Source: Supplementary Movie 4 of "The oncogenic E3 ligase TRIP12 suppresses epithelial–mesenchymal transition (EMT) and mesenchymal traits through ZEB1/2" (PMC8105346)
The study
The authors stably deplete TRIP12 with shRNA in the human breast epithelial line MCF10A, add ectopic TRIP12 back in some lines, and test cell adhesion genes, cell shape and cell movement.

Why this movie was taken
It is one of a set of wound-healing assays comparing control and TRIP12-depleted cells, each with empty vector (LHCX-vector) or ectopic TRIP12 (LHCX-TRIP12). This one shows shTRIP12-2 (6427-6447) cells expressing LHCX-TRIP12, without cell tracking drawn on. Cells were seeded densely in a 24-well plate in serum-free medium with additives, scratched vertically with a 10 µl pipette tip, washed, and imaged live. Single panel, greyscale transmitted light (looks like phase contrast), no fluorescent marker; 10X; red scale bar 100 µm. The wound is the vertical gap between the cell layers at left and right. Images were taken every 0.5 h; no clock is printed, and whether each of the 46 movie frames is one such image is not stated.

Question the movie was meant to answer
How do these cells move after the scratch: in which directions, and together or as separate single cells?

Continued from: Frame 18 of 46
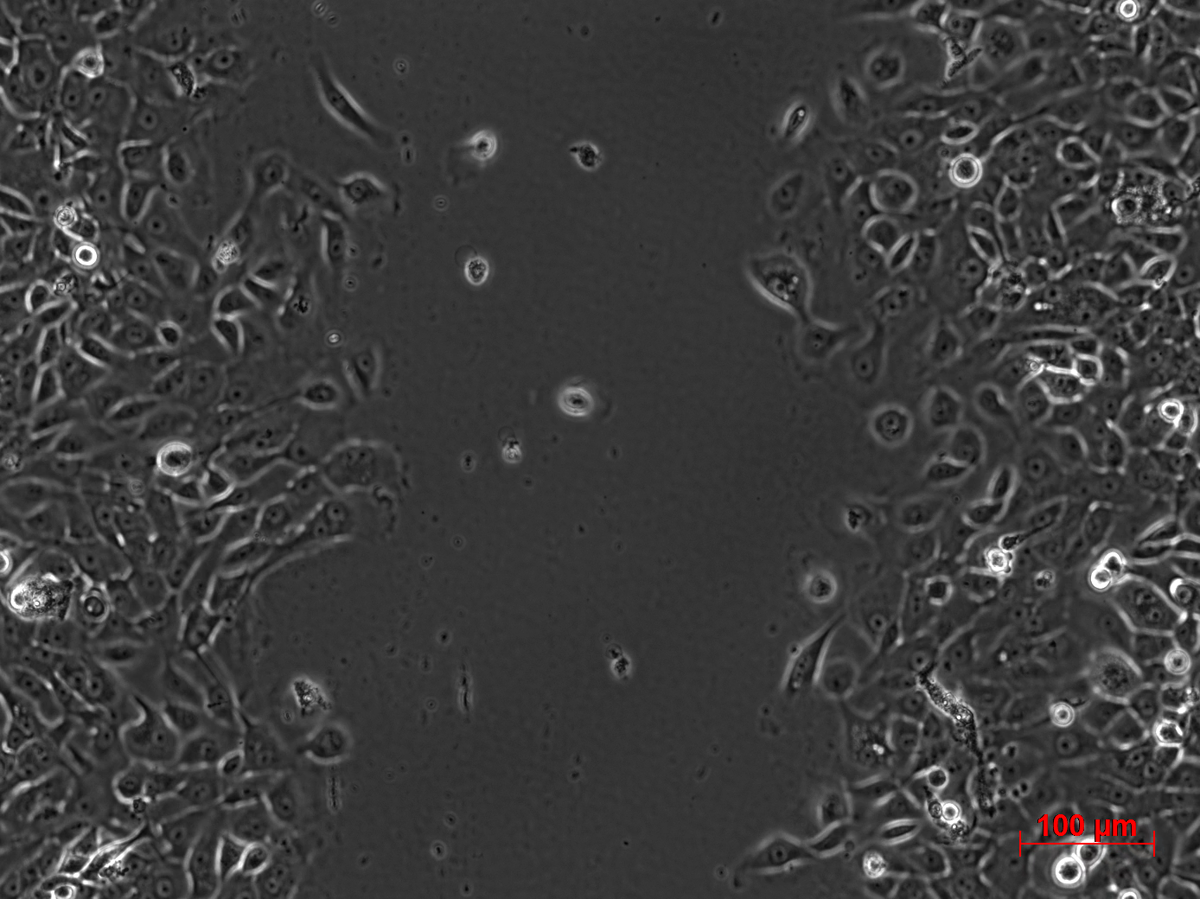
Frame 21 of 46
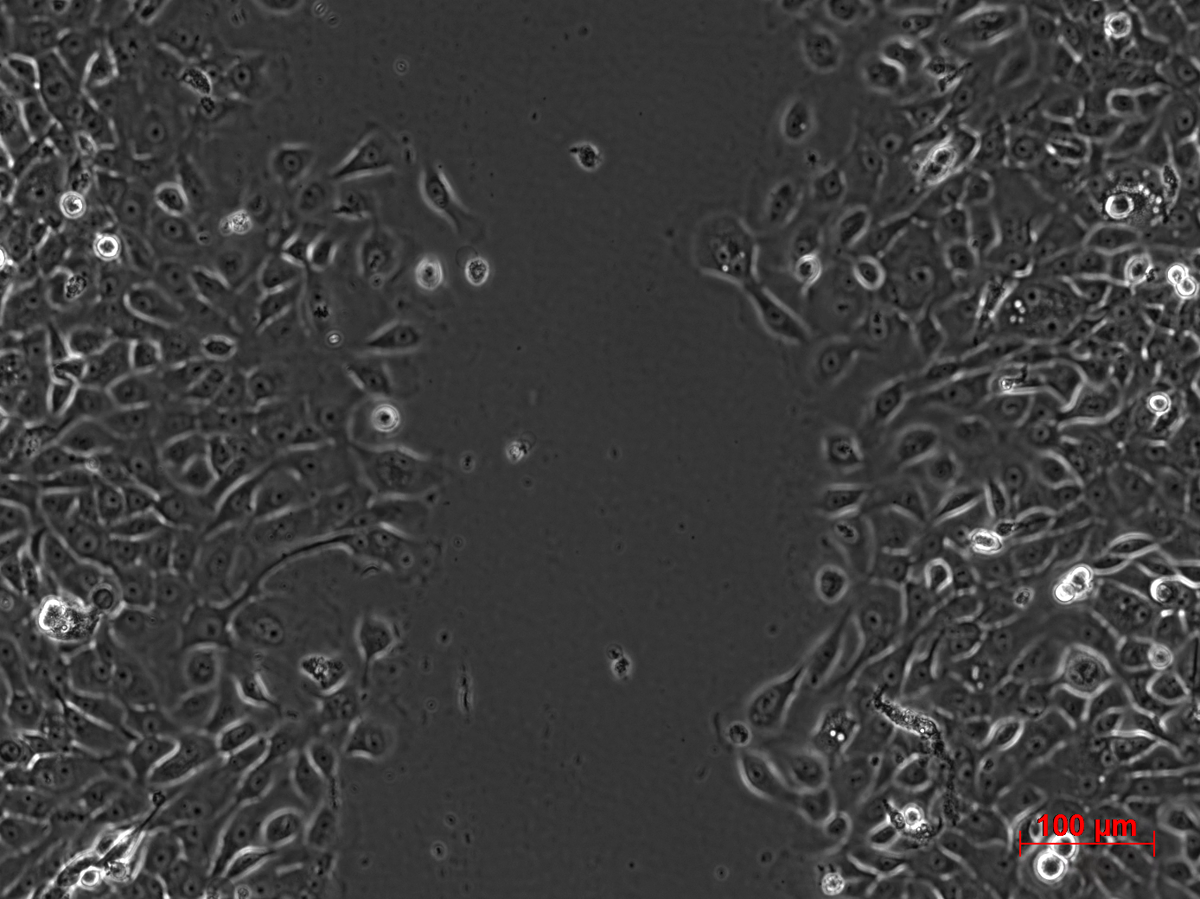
The sheets keep closing the gap together, and a cell that left earlier has returned. The round cell that apparently broke from the left three-cell row spread, travelled about 140 µm back, then rounded against that sheet. Nearby particles stayed put, so this reversal weakens the earlier drift explanation, although some drift remains possible. The incoming lone cell also turned along the left margin and rounded there, while the detached spindle crawled about 95 µm obliquely into the gap. Single cells are thus fast but poorly directed.

The left mid-margin gained about 35 µm, and an edge cell moved along the margin into the concave stretch, narrowing it. On the right, the upper leader gained about 40 µm, its follower on a thin link, and the middle edge kept filling. The lower cell with the long process swung toward the second front, bringing the two fronts together.

In each sheet a bright round cell became a doublet and then flattened, consistent with division adding cells behind the margins.

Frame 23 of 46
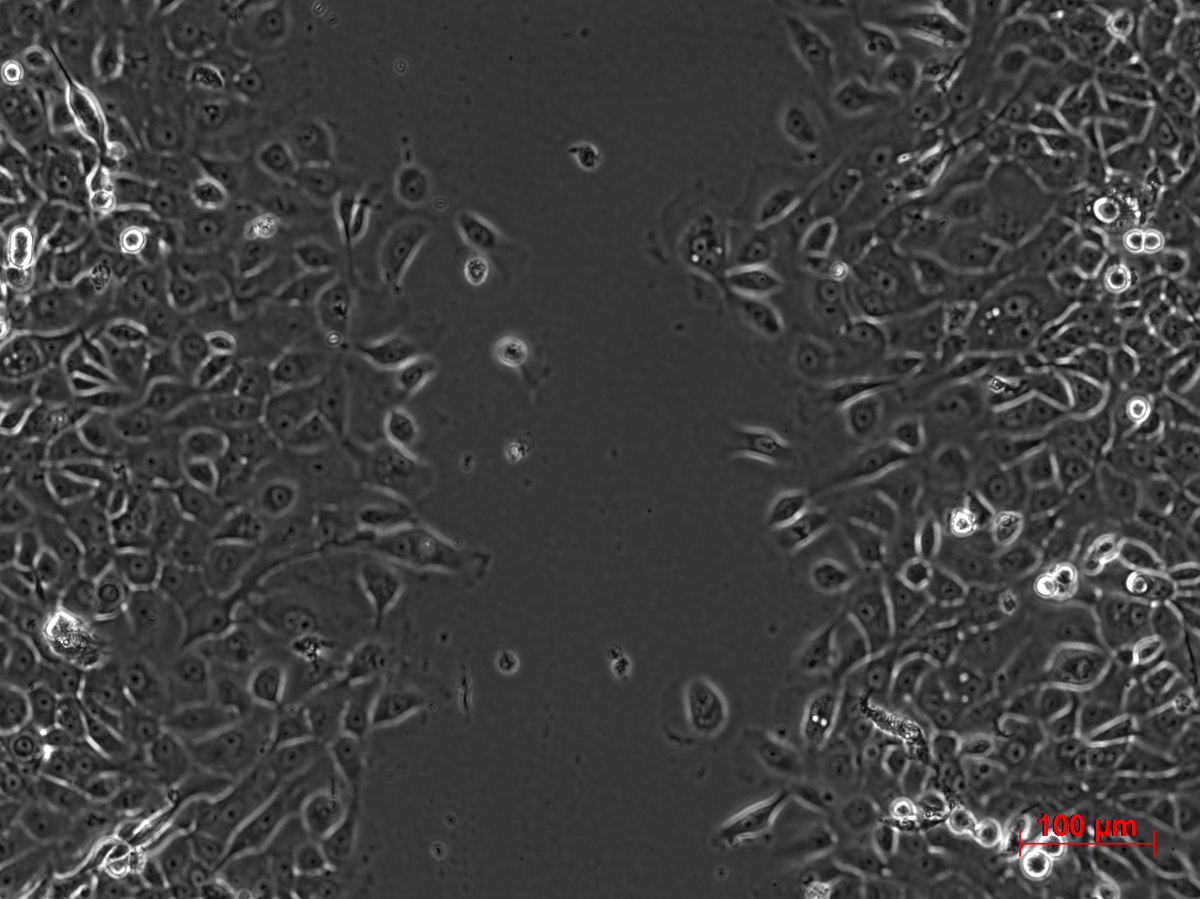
Cells at the right front now lose contact with their neighbours as the sheet behind keeps advancing, so the convergence noted earlier did not hold the second front together. Its leader stretched its link, then broke free about 50 µm farther out and broadened into a lone, ovoid cell. From the middle margin, a granular edge cell rounded up, detached and elongated again about 60 µm into the gap. Traction at the front has probably exceeded junction strength, though these cells may rejoin. In contrast, the upper leader held its connections: a third cell moved up about 40 µm beside its follower.

The left sheet stays more cohesive. Its mid-margin leader gained about 35 µm, and an edge cell below moved up along the concave stretch, filling it rather than heading outward. One of the rounded lone cells there left again, travelling about 85 µm obliquely with a protrusion ahead, which supports active, poorly directed movement. A small round body crossed from the right margin even faster, possibly by drifting.

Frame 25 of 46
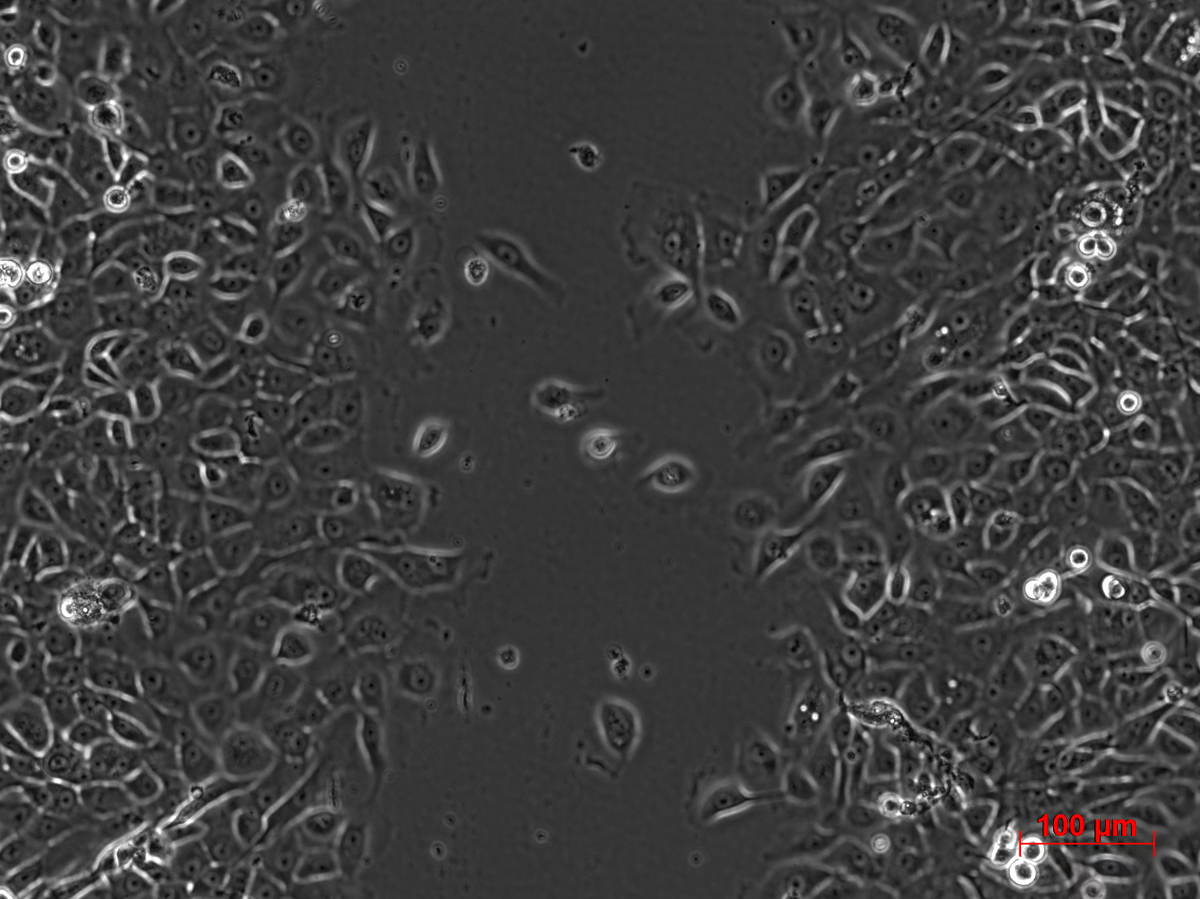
Cells that broke from the right sheet have not rejoined it; they keep crawling outward, so some single cells here move more persistently than earlier notes implied. The former second-front leader and the granular cell each gained about 65 µm toward the opposite sheet at a steady pace. Internal front–rear polarity probably sustains this without junctions, perhaps helped by contact inhibition from the sheet behind.

The left margin has loosened too: its edge cells rearranged, and one probably rounded and left, joining the earlier lone cell in mid-gap, though their identities are uncertain. Together with the granular cell they now form a loose row of three, still visibly separate.

Collective advance continues alongside. The right upper leader spread its lamellipodium about 20 µm farther, while a follower moved up roughly 60 µm beneath it, making a broad connected cluster. The left mid-margin leader's tip stalled as the cells around it regrouped, resembling the earlier pause-and-catch-up.

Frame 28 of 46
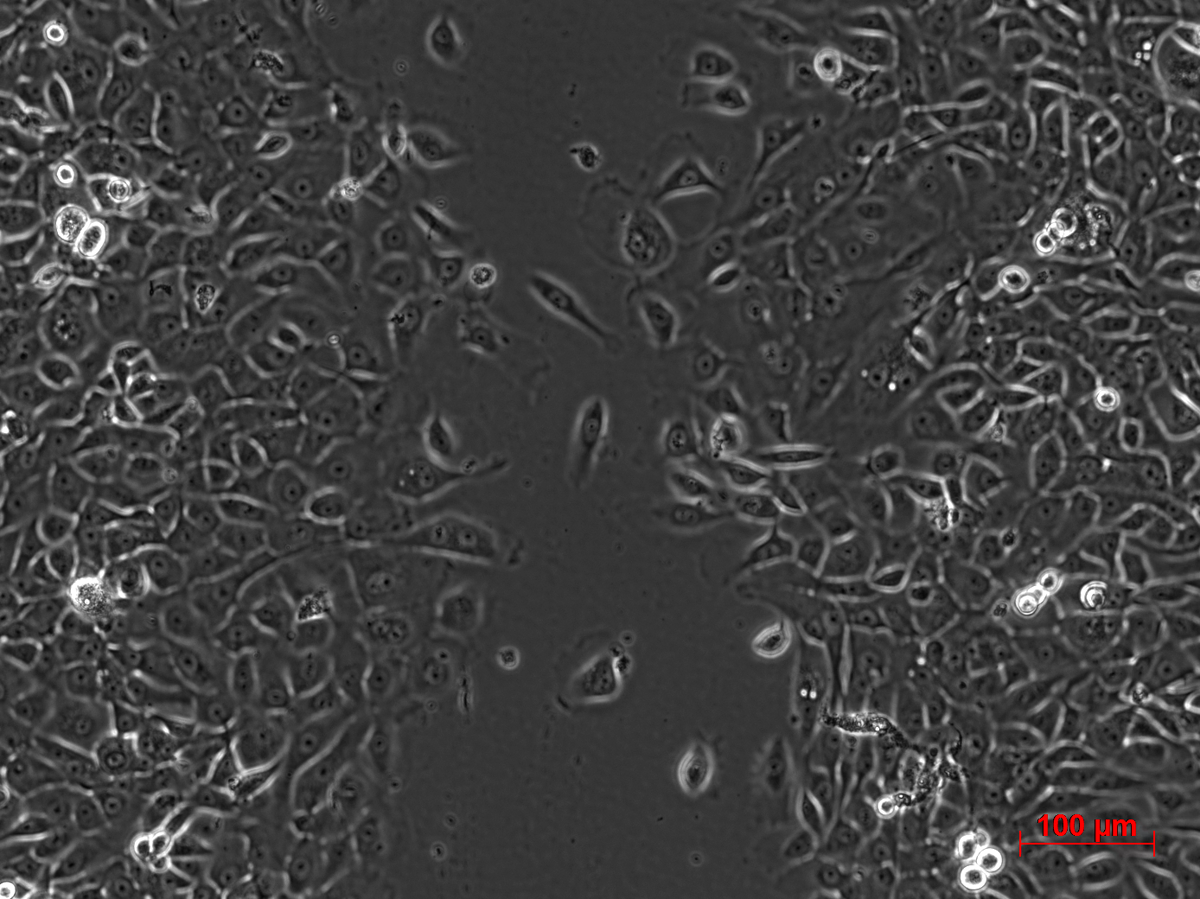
Loose cells are now crossing from one sheet to the other, and the right front takes some in while losing others. Of the mid-gap row of three, the two that apparently came from the left side kept heading for the opposite margin, one of them travelling about 130 µm with a fleck of debris stuck to it. They joined a crowded group on the right mid-margin as that margin itself moved out to meet them. The granular cell crawled about 35 µm farther out, then apparently turned back into the same group, so its outward course did not last. A cell shed by one sheet can thus be taken up by the other.

Meanwhile a follower beneath the right upper leader broke away and crawled about 120 µm obliquely down the gap, so that cluster was less firmly joined than it looked. Lower down, an edge cell rounded, left the right sheet and met the former second-front leader; they then moved apart to about 100 µm, resembling contact inhibition of locomotion rather than stable junction formation.

On the left, one upper edge cell departed along the margin, but the mid-margin leader resumed, gaining about 25 µm, and broad lamellae spread above it. Collective advance has narrowed parts of the gap to roughly 100 µm.

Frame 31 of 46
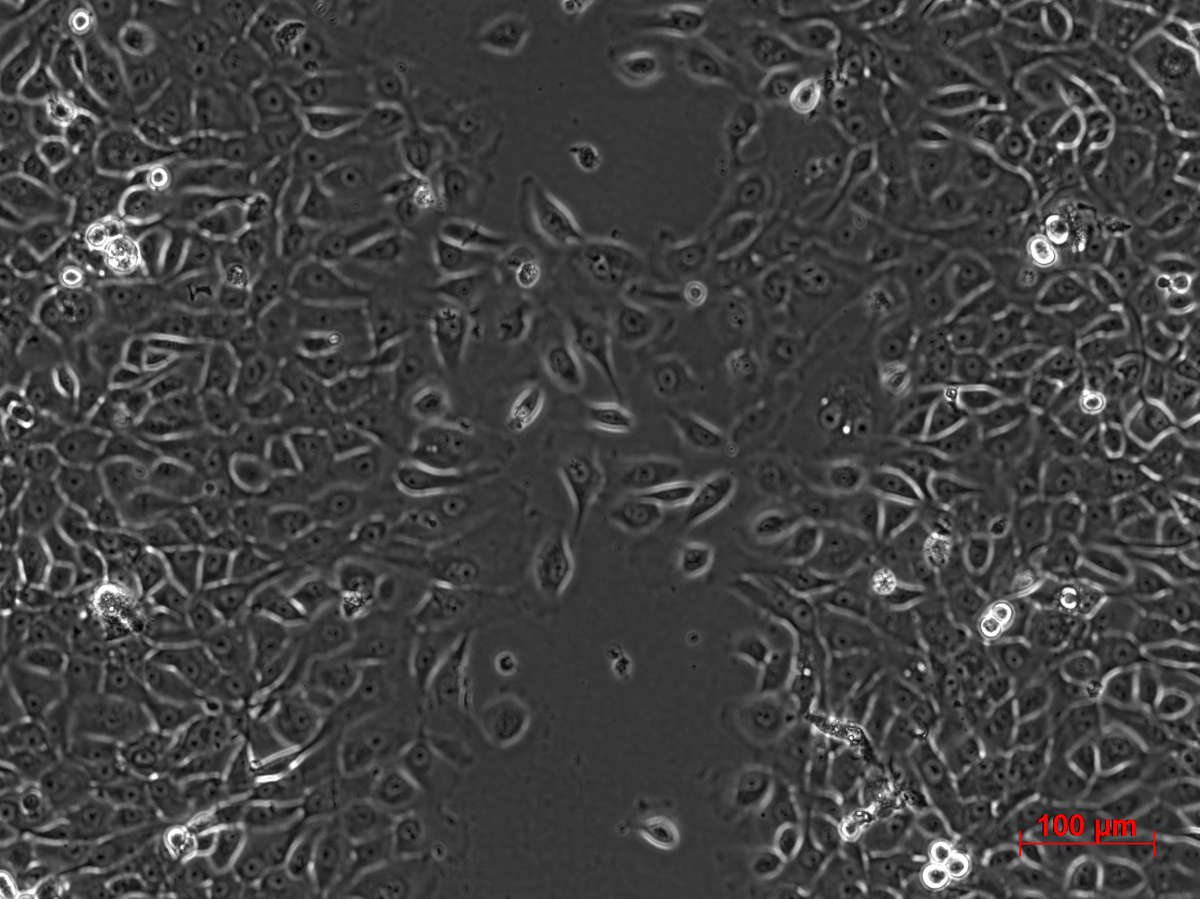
The two sheets have met: over about 300 µm of the middle gap, right-hand cells and advancing left margin cells now form a bridge. This junction is loose: many cells in it stay spindle-shaped, overlapping or joined by thin processes, with bare substrate between some. Contact between fronts normally slows protrusion as cadherin junctions mature; that maturation is not yet evident here.

Leading cells helped make the bridge. A triangular cell near the right upper leader crossed about 100 µm toward the left sheet, while the leader behind crept 30–40 µm. Of the two cells that had moved apart below, one travelled about 90 µm to the bridge and touches a neighbour's process; the other apparently returned to the right margin. Their separation was therefore only temporary.

Below the bridge, the margins advance more collectively, narrowing the opening to roughly 200 µm, although one left edge cell detached and crawled along its margin. Single cells still wander in both remaining openings.

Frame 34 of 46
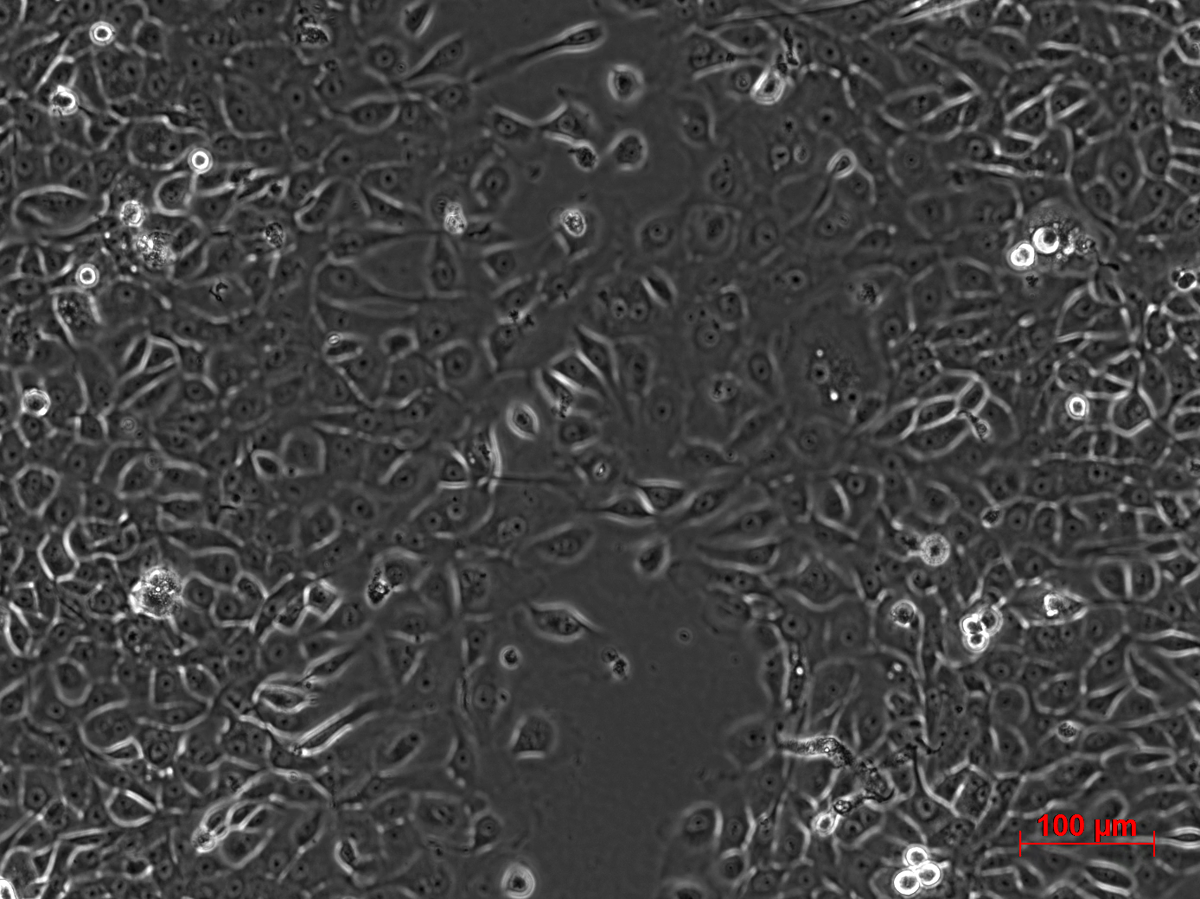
The bridge between the two sheets is consolidating into tissue: most of the bare substrate within it has been covered, and many cells on its right side have become broad and flat. Contact probably calms protrusion there and lets adhesions build, though junction proteins are not visible. On its left side, spindle cells still fan and overlap, so integration is incomplete. Long cells now lie crosswise along the bridge's lower edge, perhaps stretched between the sheets.

Above, the left front gained about 60 µm while cells from the right side crossed as loose singles; one spindle now reaches the left sheet through a long process. Below, closure is patchy: both margins moved inward near the bottom of the field, narrowing the opening to roughly 120 µm, but it stays wide just under the bridge.

The detached left-margin cell went out about 50 µm and came most of the way back, and a spindle apparently slipped off the bridge's underside. Single cells thus still wander while the sheets fuse.

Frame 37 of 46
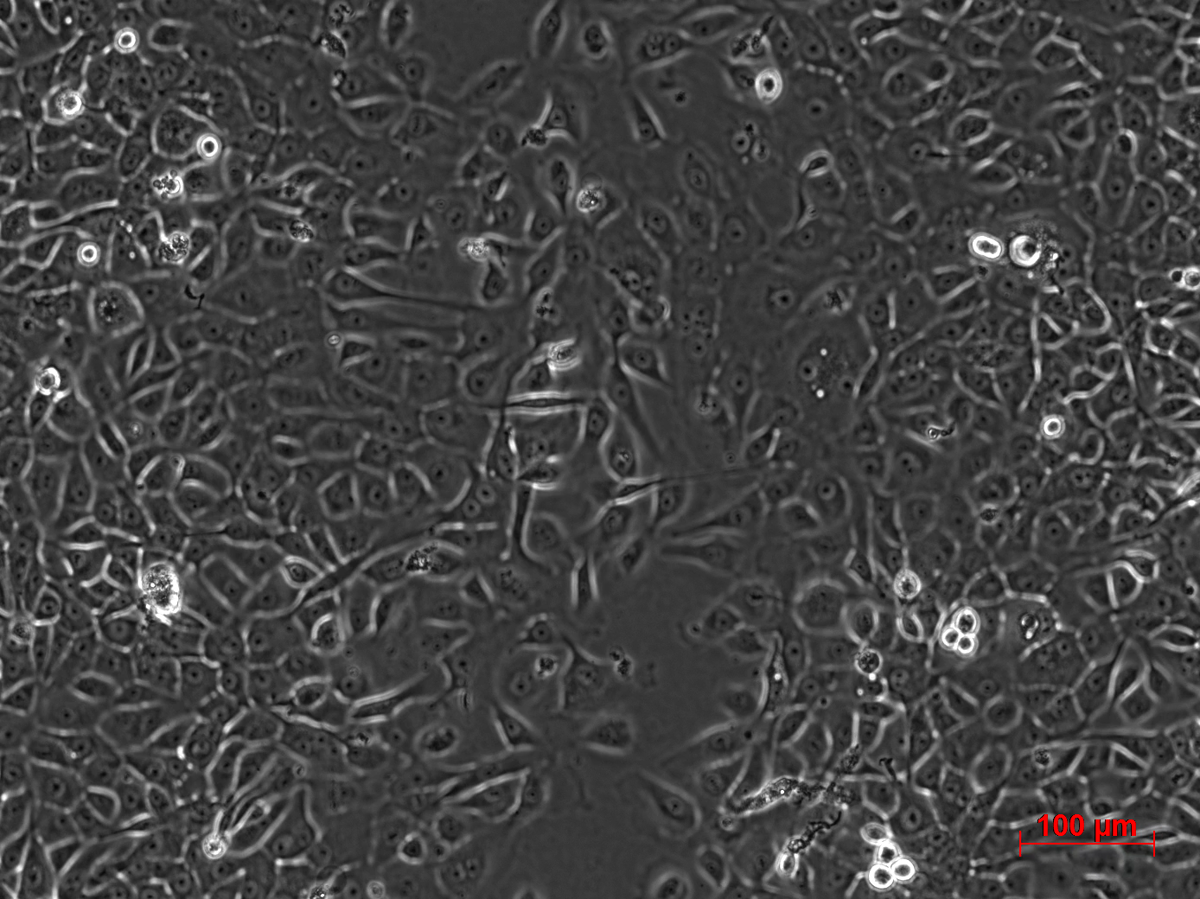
The two sheets are closing the remaining openings mainly by drawing loose cells into the front. Below the bridge, the left sheet has moved out around lone cells it had shed: a spindle that stood apart now lies in a loosely connected group, and another isolated cell, some 55 µm into the gap, touches a left-hand neighbour's process. A right edge cell points back toward it, leaving roughly 60–120 µm open.

Followers contribute too. Bright round cells well behind both margins shifted toward the wound, by up to about 18 µm on the left and mostly 12–28 µm on the right, in opposite directions, so the sheets themselves are flowing rather than the stage drifting. These passengers stayed round, arguing against mitosis for most.

Above, spindle cells from both sides have made a patchy second contact, extending the bridge upward. The bridge is less settled than I suggested: its cells keep reorienting, stretch crosswise and leave small spaces, probably because traction from both sheets still outpaces junction building.

